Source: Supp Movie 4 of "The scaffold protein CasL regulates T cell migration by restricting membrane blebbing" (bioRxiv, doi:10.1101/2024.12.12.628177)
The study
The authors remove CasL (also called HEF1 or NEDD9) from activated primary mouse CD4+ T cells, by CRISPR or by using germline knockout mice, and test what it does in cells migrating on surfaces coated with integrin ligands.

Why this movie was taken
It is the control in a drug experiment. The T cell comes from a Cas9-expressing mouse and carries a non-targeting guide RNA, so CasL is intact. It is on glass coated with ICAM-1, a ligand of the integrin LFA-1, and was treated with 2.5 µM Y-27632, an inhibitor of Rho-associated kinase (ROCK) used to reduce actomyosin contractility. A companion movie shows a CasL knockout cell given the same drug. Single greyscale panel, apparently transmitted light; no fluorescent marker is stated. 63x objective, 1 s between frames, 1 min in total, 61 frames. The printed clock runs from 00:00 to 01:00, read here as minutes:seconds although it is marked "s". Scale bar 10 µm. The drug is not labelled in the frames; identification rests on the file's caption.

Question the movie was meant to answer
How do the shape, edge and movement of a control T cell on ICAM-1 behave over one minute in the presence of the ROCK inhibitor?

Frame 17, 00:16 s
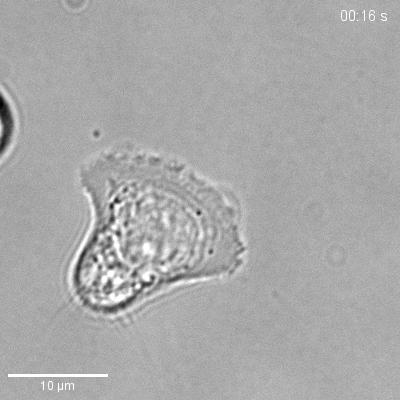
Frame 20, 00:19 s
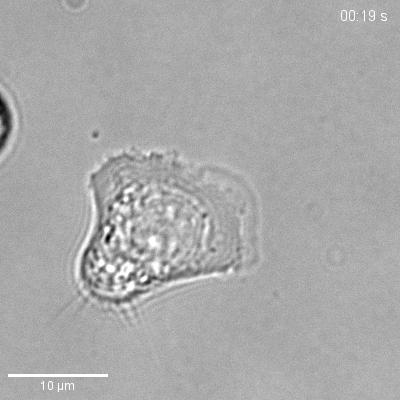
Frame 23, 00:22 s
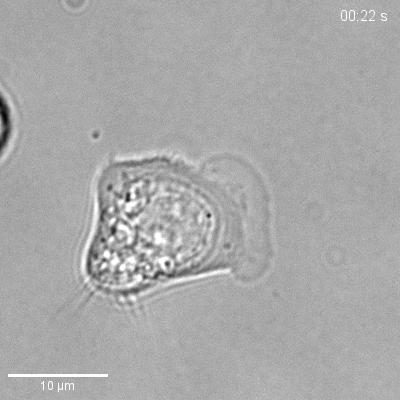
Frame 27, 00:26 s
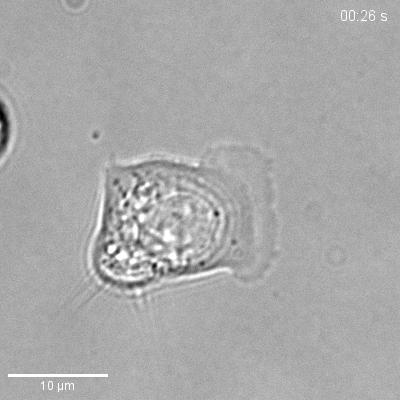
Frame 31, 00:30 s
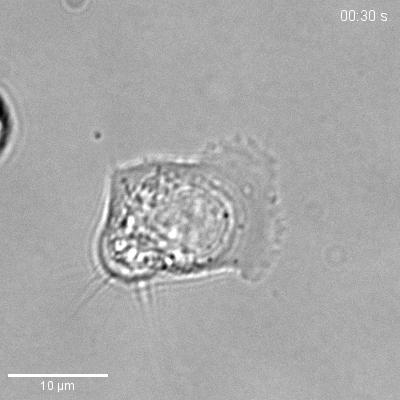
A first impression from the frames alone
Three eruptions of a smooth, very thin sheet leave the old jagged margin behind as a ridge; they share features with flat, substrate-adhered blebs as well as with lamellipodia. Seen: on three occasions a smooth-edged sheet with almost no contrast grows past a stalled, toothed margin. The old margin stays visible as a line at its base. The first sheet widens into a cap that overhangs its base, and the last looks like a thin closed outline. Established: blebs detach membrane from cortex, start smooth, can overhang a narrow neck and leave a cortical scar at their base; lamellipodia grow over several seconds by Arp2/3-driven assembly. Inference: the several-second growth and flatness favour actin assembly, but the persistent ridge, smooth outline and overhanging cap also fit membrane spreading over ICAM-1 ahead of its cortex, with actin filling in later. The notes lean toward actin, but transmitted light cannot settle it. If adhesion rather than contraction pulls membrane off the old cortex, such lobes could occur even in the ROCK inhibitor.

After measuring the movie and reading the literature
Smooth front sheets grow steadily, unlike popping blebs
All three thin smooth sheets at the front of this one drug-treated T cell are real, but they push out steadily for several seconds, look like sheets in an untreated normal cell, and are most simply read as ordinary successive lamellipodia, although actin was never imaged in them.

What cannot be tested comes first: this cell carries no actin or membrane label, so what pushes its edge is inferred. What can be tested is how the edge moves.

A T cell crawling on ICAM-1 with ROCK kinase inhibited throws out smooth, almost invisible sheets past a toothed margin. The first reader asked whether they might be flat blebs, membrane lifted from its cortex, rather than lamellipodia. The sheets are real, 3 of 3 in this one cell, and drift or brightness changes do not explain them.

Typical blebs pop and stop; actin-driven sheets push on. My first tracking used different methods for sheets and blebs and could have hidden jumps, so I repeated it with one method. All three sheets advanced over 4 to 8 s, at about 0.44, 0.57 and 0.70 um/s, with no 1 s step above 0.81 um. They slow a little towards the end. In an untreated cell lacking CasL, one lobe leapt 2 to 3 um within a second, so the method does find a pop. A second lobe was intermediate, and a third, smooth and rounded, grew slowly at about 0.2 um/s. That counts against using slow growth alone to exclude blebs, and I lowered my confidence for it.

The features that suggested a bleb are not special to this movie. Smooth outlines and a line left behind also appear in the untreated wild-type cell, where 2 of 2 measured sheets advanced at 0.53 and 0.59 um/s. In a knockout cell given the drug, one sheet behaved alike, one slowed more, and one could not be tracked. The base line of the first sheet is gone within about ten seconds, and its smooth edge becomes toothed in turn. Whether that line was old cortex is unknown.

The authors already call these fronts lamellipodia and count as blebs only smooth round protrusions appearing within 2 s. Figs 3A and 4A show such sheets; Fig. 5A shows an actin-rich front in a fixed, undrugged wild-type cell. They do not measure the cycle. The nearest paper I opened reports neutrophil pseudopods extending at a constant 0.75 um/s for 5.1 s over 3.3 um, close to the numbers here; HL-60 cells make actin-filled sheets on glass. Little is left as new.

I put ordinary lamellipodia at about 85% and an adhesive flat bleb at about 10%, for this one cell. One frame per second would miss a short membrane-first step. A test should avoid Lifeact, which did not label such pseudopods in HL-60 cells.

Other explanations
(1) Membrane spreading on ICAM-1 ahead of its cortex (flat adhesive bleb), about 10%. For: smooth edge, base line, overhang, slight slowing, occurs despite ROCK inhibition; adhesion could slow a bleb, as the slow knockout lobe may illustrate. Against: no pop in 3 of 3 sheets, near-linear growth, same sheets in an untreated wild-type cell, base line of sheet 1 gone within about 10 s. The needed membrane-versus-actin test is missing. (2) Drug-specific behaviour, about 3%: against, 2 of 2 measured sheets in the undrugged wild-type cell. (3) File, focus or drift artefact, under 1%. The nature of the base line is a separate question: old cortex, ruffle or thickness step cannot be told apart here.

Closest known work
Nearest: PMC7725310 (opened, passages): about 4000 pseudopods in several species extend at constant rate then stop; neutrophils 0.75 um/s, 5.1 s, 3.3 um. Same kinetics and similar size; not T cells, ICAM-1 or this drug. Left as new: only numbers for three sheets in one drugged T cell.
PMC5614560 (opened, passages): HL-60 cells on glass make thin sheets filled with actin, unlike spherical blebs; similar lamellae in fixed Jurkat cells. Lifeact did not label these pseudopods, which weakens the first reader's proposed Lifeact test.
PMC2808253 (opened, passages): in a human T-cell line ROCK inhibition reduces nocodazole-induced blebs and restores lamellipodia.
PMC5062559 (opened, passages): 1 frame/s actin imaging in Jurkat cells, slow or zero retrograde flow (17 nm/s); no renewal cycle in passages read.
PMC7028084 (opened, passages): Arp3-depleted T cells lose lamellipodia and form balloon-like blebs.
PMC4072770 (not opened, search abstract): amoeboid-like protrusions at similar edge rates when Arp2/3 is inhibited, so speed alone is not proof.

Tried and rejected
First tracking compared unlike methods: sheets with a seeded window that could not record a step over about 1 um, blebs with a threshold. That was biased, so all events were re-traced with one unwindowed method; sheets still showed no pop, but the bleb control fell to 1 clear pop in 3 lobes. Failures of the new tracker: first frame of the oblique sheet 2 line, 3 frames of one wild-type line, one Movie 5 sheet. Interior brightness as a test of later filling was dominated by fringes and gave no interpretable trend. Searches for flat adhesive blebs or bleb-lamellipodium hybrids found no match, weak evidence of absence.

